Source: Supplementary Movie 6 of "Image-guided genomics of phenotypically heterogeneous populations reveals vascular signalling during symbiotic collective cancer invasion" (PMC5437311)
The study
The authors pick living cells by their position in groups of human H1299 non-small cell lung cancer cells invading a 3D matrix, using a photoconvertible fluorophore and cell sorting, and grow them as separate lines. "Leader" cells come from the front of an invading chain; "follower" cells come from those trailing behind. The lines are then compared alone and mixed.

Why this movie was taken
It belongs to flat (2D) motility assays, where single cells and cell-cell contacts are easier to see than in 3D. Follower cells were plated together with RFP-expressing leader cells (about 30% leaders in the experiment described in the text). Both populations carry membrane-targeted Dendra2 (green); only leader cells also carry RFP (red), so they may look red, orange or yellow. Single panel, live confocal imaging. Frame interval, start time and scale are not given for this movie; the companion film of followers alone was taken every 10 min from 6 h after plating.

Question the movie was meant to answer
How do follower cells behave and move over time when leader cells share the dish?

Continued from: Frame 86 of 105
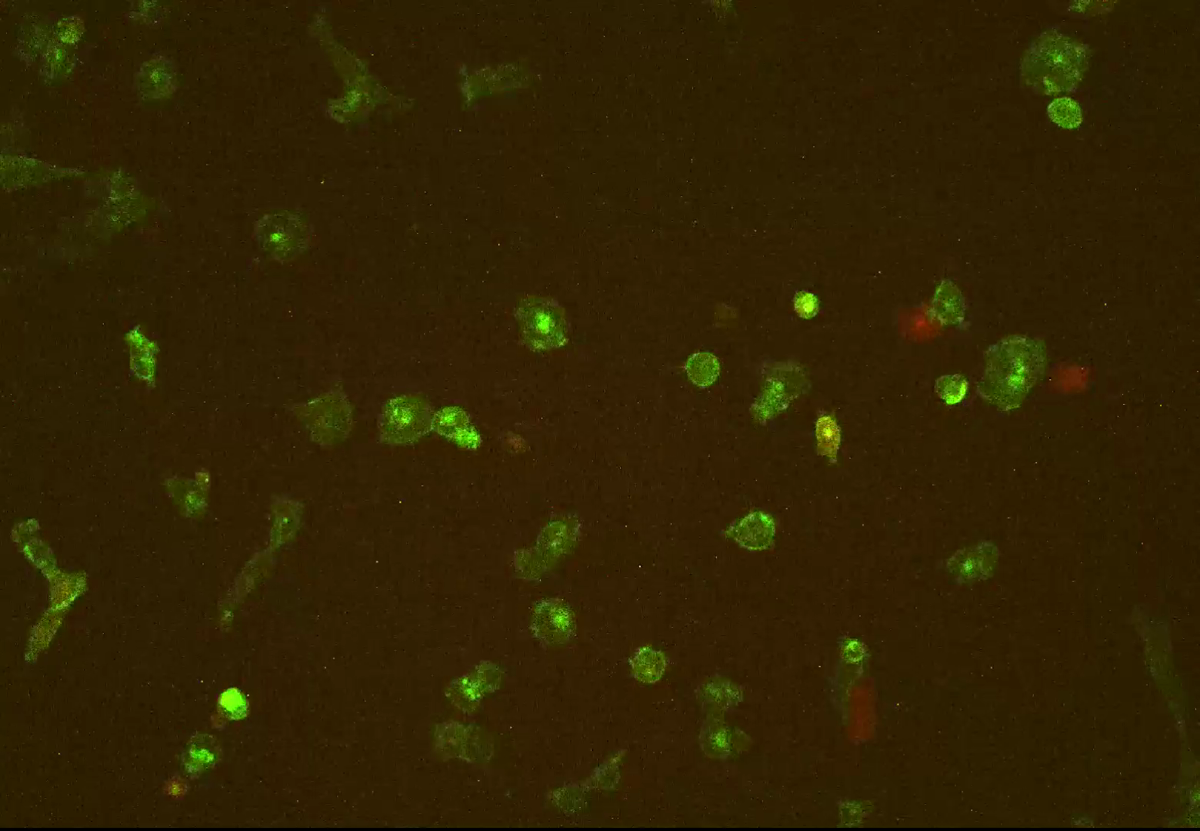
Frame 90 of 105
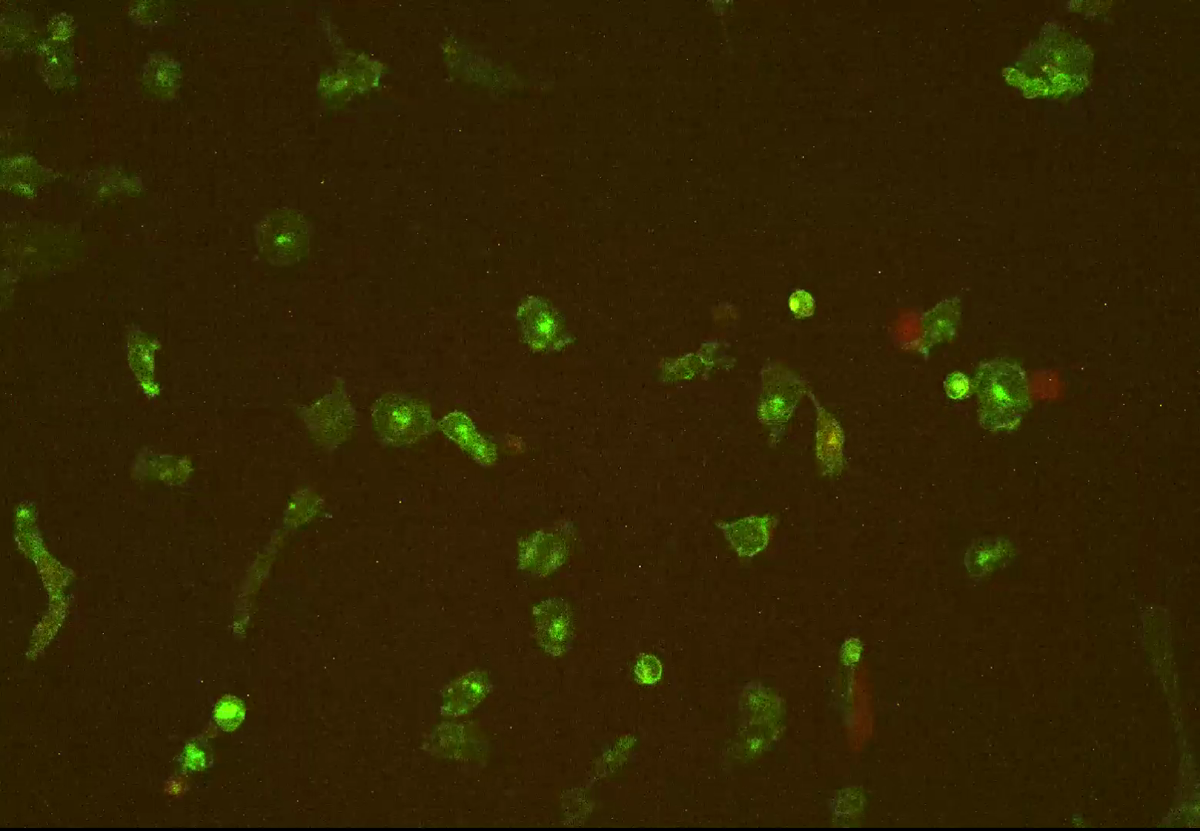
A probable follower near the centre divides, confirming the mitosis suspected at frame 83: the cell is still a smooth sphere at frame 87, two adjoining bodies at frame 88, and by frame 90 the daughters are flattening into irregular, ruffled shapes as adhesion returns.

Leaders also become more engaged. The double-signal leader right of centre spreads and lengthens, and by frame 90 a thin strand joins it to the neighbouring follower. No strand was visible at frame 89, so a newly extended process seems likelier than a stretched old contact, though which cell made it is unclear. The lone RFP leader closes on the large flat follower and abuts it by frame 89–90, while a small round cell touches the opposite side; the follower changes outline but barely travels.

At the left edge, the mixed chain stays joined. At upper right, a round follower elongates, bends, and by frame 90 lies lobed along its flat neighbour's margin, probably crawling on contact, though division is possible. The long-armed top follower retracts a side arm without visible leader contact.

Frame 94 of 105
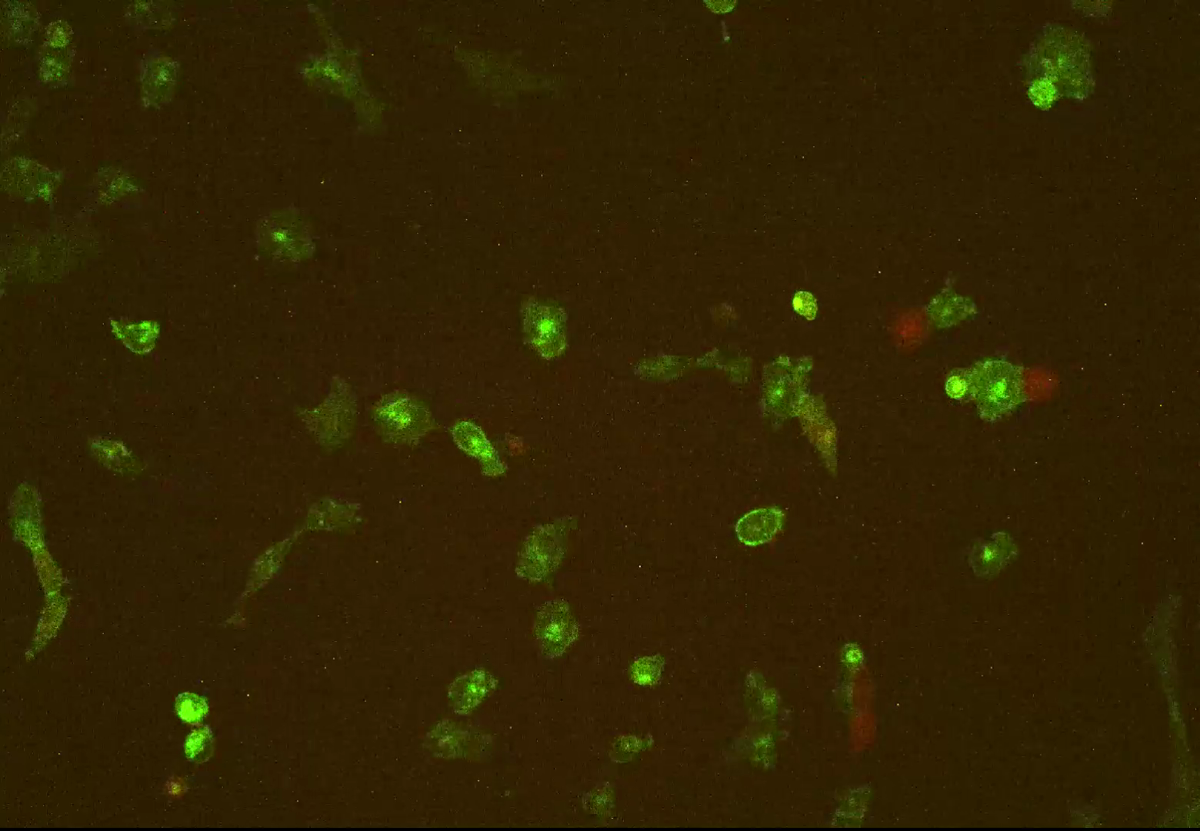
Leader–follower contact right of centre consolidates rather than remaining a passing touch. The double-signal leader and its neighbour shorten and thicken their connecting strand, and by frame 93–94 their cell edges abut. Adhesion followed by actomyosin contraction or membrane advance along the strand would explain this, but neither cell is clearly being led.

Probable followers make and stretch similar links without leaders. The pair at left stays joined at a narrow waist while its lower cell shortens by frame 92, then sends a process outward, consistent with protrusion biased away from contact. The recent daughters near the centre elongate apart along a thin connection, either a tether or a persistent cytokinetic bridge. Two low cells, by contrast, part.

The brightest round cell at lower left jumps against its neighbour between frames 92 and 93, as their link disappears, suggesting tension-driven retraction of a weakly attached body.

A follower below the leader becomes a smooth oval by frame 94, possibly entering mitosis; the lobed cell at upper right compacts into a ball, so division there gains no support.

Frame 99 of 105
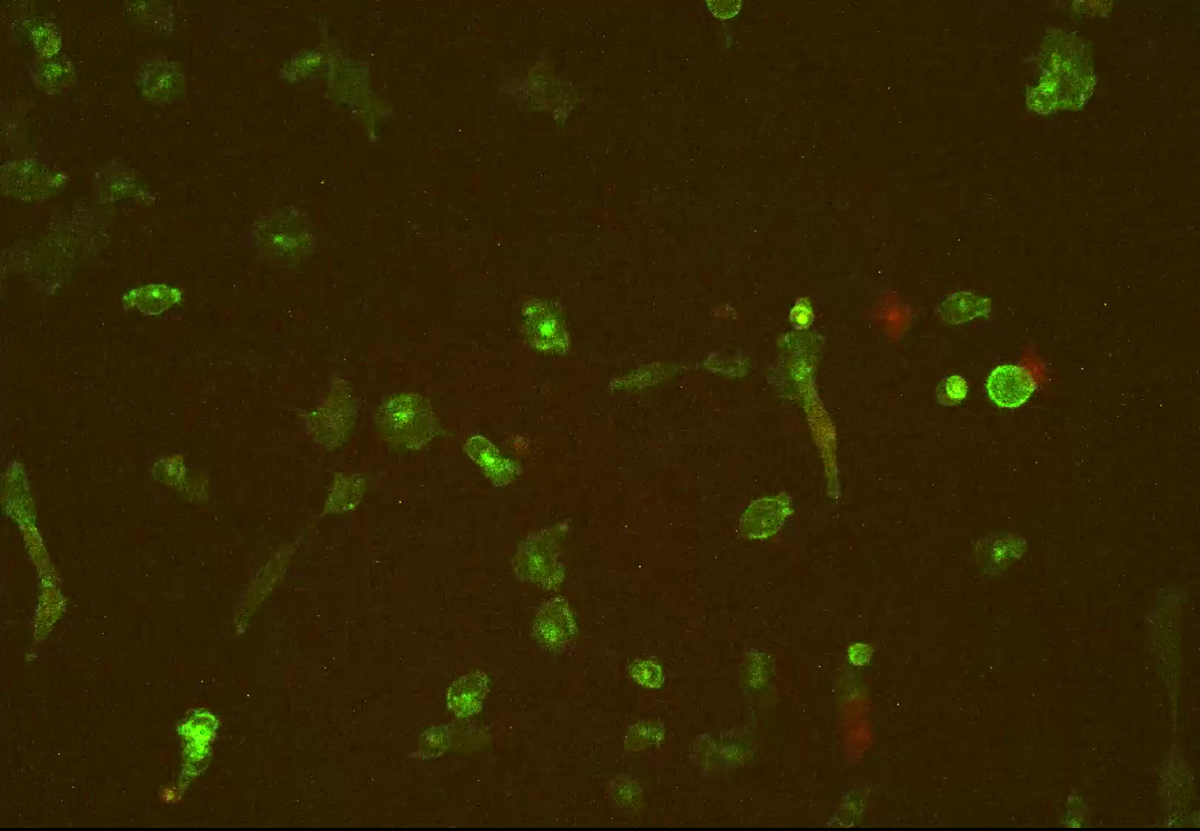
A large flat follower abandons its spread shape in the presence of a leader. It retracts its margin by frame 95 and is a smooth, ring-edged sphere from frame 96, losing the small round cell on one side while the RFP leader stays attached on the other. Mitotic rounding fits best, but no daughters are visible yet. Nearby, the long-coupled follower and its RFP leader part by frame 99, so even lasting leader contact is reversible.

Right of centre, the double-signal leader keeps contact while lengthening away from its follower, whose opposite end reaches a round double-signal cell by frame 99. This resembles contact-biased protrusion, not towing: the follower barely travels.

Followers' links remain fragile. The left pair's waist thins to a strand, the recent daughters' connection narrows, and the strand to the follower beside the small RFP cell is lost by frame 99. At lower left, the bright pair instead merges outlines and extends to a small RFP-positive body.

The smooth oval below the leader becomes angular without dividing, weakening my mitosis reading.

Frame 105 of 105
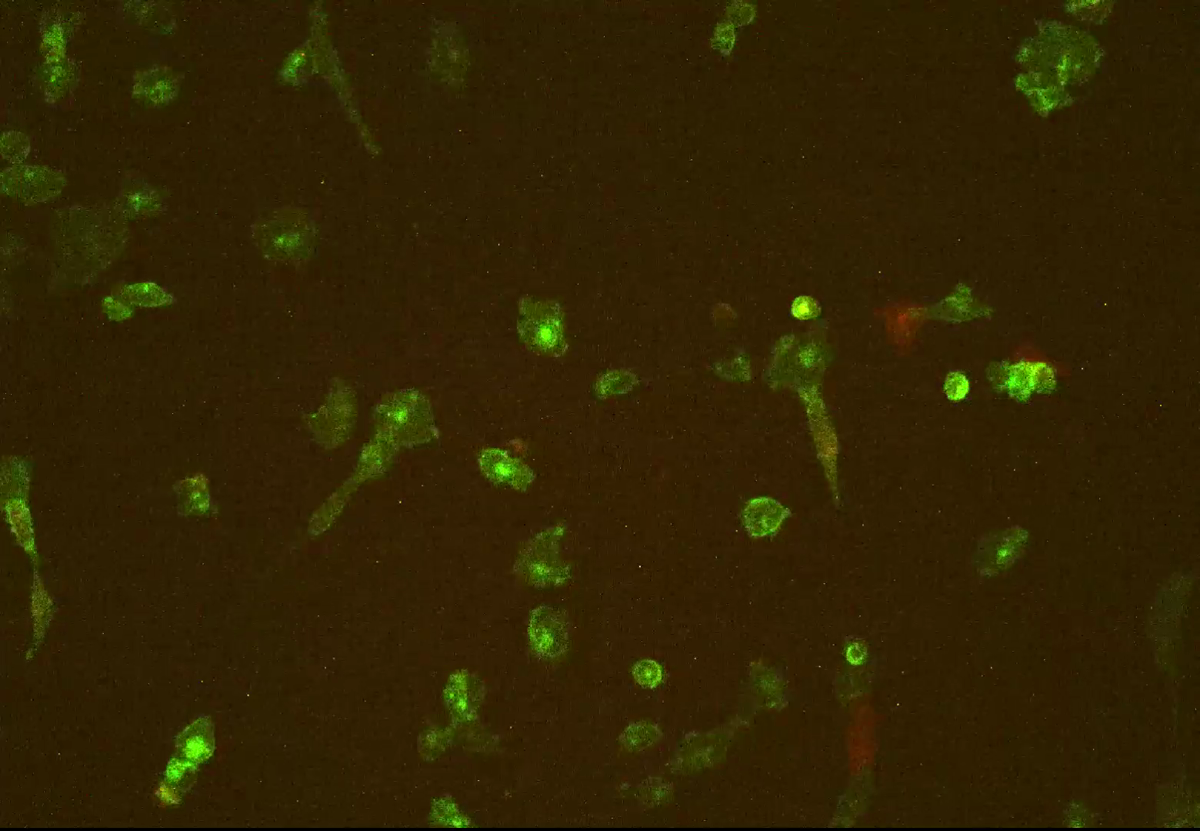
The large follower that rounded up beside the RFP leader is probably dividing, which strengthens the mitosis reading. It stays a smooth sphere through frame 102, then is a lobed, ruffled mass at frames 104–105, as expected for blebbing and re-spreading daughters, although two separate cells are not resolved. The leader stays against it throughout.

The clearest joint migration so far involves followers only. The stretched left pair does not break: its upper cell advances onto a larger follower, meeting it by frame 104, while the lower cell shortens, moves after it and leaves a fading tail. Adhesion across the waist probably transmits traction, so towing needs no visible RFP leader. The central daughters' strand, by contrast, is gone by frame 105 and both cells compact.

Mixed contacts grow too. Low in the field, the RFP leader still touches the flattened follower at one end, and a second follower at its other end sends a process up to it by frame 104–105, making a follower-leader-follower file that lengthens without travelling. The RFP leader and follower that parted rejoin through a narrow process, the leader's edge pointing toward its partner by frame 104. Across the movie, leader contacts are repeatedly made and lost without consistently directing follower movement; this film alone cannot exclude secreted leader effects.

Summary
Traction, adhesion and division together keep rearranging these H1299 cells. Probable followers (Dendra2 without obvious RFP) start mostly round and solitary at frame 1. By frame 14 they have flattened and begun to protrude and pull apart; some then crawl clear of their starting place, while others extend and withdraw on the spot. Their contacts yield under load: a tether breaks at frames 35–37, a four-cell chain forms by frame 59 and loses a member by frame 60, and the bright cluster splits at frame 54.

Leaders also change state. A low RFP cell elongates by about frame 53, the RFP pair separates at frames 56–57, and round double-signal cells at the left edge and right of centre spread between about frames 57 and 90. Mixed contacts become more prominent from frame 70, including elongated, end-to-end arrangements by frame 86.

Probable followers divide at frames 3–4, 21–22, 47–48, 48–51, 78–80 and 87–88; the large follower that rounds at frame 96 probably divides by frame 105. One double-signal leader probably divides at frames 38–44. Actomyosin contraction and actin-driven protrusion are inferred, not imaged. Elapsed time is unknown: every sixth frame repeats, leaving 88 distinct images, about 14.5 h if they were taken every 10 min as in the companion film.

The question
Partly answered. With leaders in the dish, followers spread, crawl, divide and exchange partners, mostly as individuals. The companion film of followers alone gives a rough comparison. There, followers ruffle in place and gather into lasting groups; here, isolated single-signal cells move about twice as far over twelve distinct frames (medians about 21 against 9 pixels, similar cell sizes), and fewer are clustered. This agrees with followers dispersing more when leaders share the dish. It is one field each, with local density and time since plating not matched, so it does not prove a leader effect.

Direct leader contact has no consistent effect. The round follower beside the RFP pair shows no spreading or crawling through frame 54, spreads only after contact ends (frame 64), and changes shape alongside a leader at frames 71–72. Another follower flattens beside the low RFP leader and stays against it from frame 70 to the end, yet hardly travels. Late mixed chains (frames 86–105) show that followers can stay attached to elongating leaders, but not that leaders tow them. Followers also link and move without visible leader contact (frames 99–105). Any broader effect would therefore more likely be indirect, for example through secreted factors: other work reports that H1299 leaders overexpress VEGF-pathway components that help recruit followers and remodel fibronectin (PMC5991406). Neither is imaged here, and weak RFP makes some identities uncertain.

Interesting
1. A stretched left-hand follower pair advances together at frames 99–105, the lower cell trailing a fading tail. Followers may transmit traction and form a temporary front and rear. Confidence is moderate for linked movement, low for towing. Traction-force imaging, laser cutting of the waist and cadherin blockade would test it.

2. Leaders elongate while touching followers (left edge by frame 86; low in the field by frame 85; right of centre at frames 94–105). Contact may bias Rac-driven protrusion toward the free edge, as N-cadherin contacts do in neural crest cells (PMC2913244). Confidence is low to moderate, because few cells do this, the low leader had already elongated before contact, and many cells spread late anyway. Rac biosensors, and comparing protrusion angles in touching and isolated leaders, would help.

3. A leader can divide here: the left-edge double-signal sphere becomes two bodies with roughly equal RFP, both of which later spread. Other work reports that H1299 leaders proliferate about 70% more slowly than followers, with mitotic defects corrected by follower-conditioned medium (PMC5991406). One probable division among a minority of leaders cannot show rescue, so confidence in any link is low. Nuclear and FUCCI reporters, tracked in pure and mixed cultures, would test it.

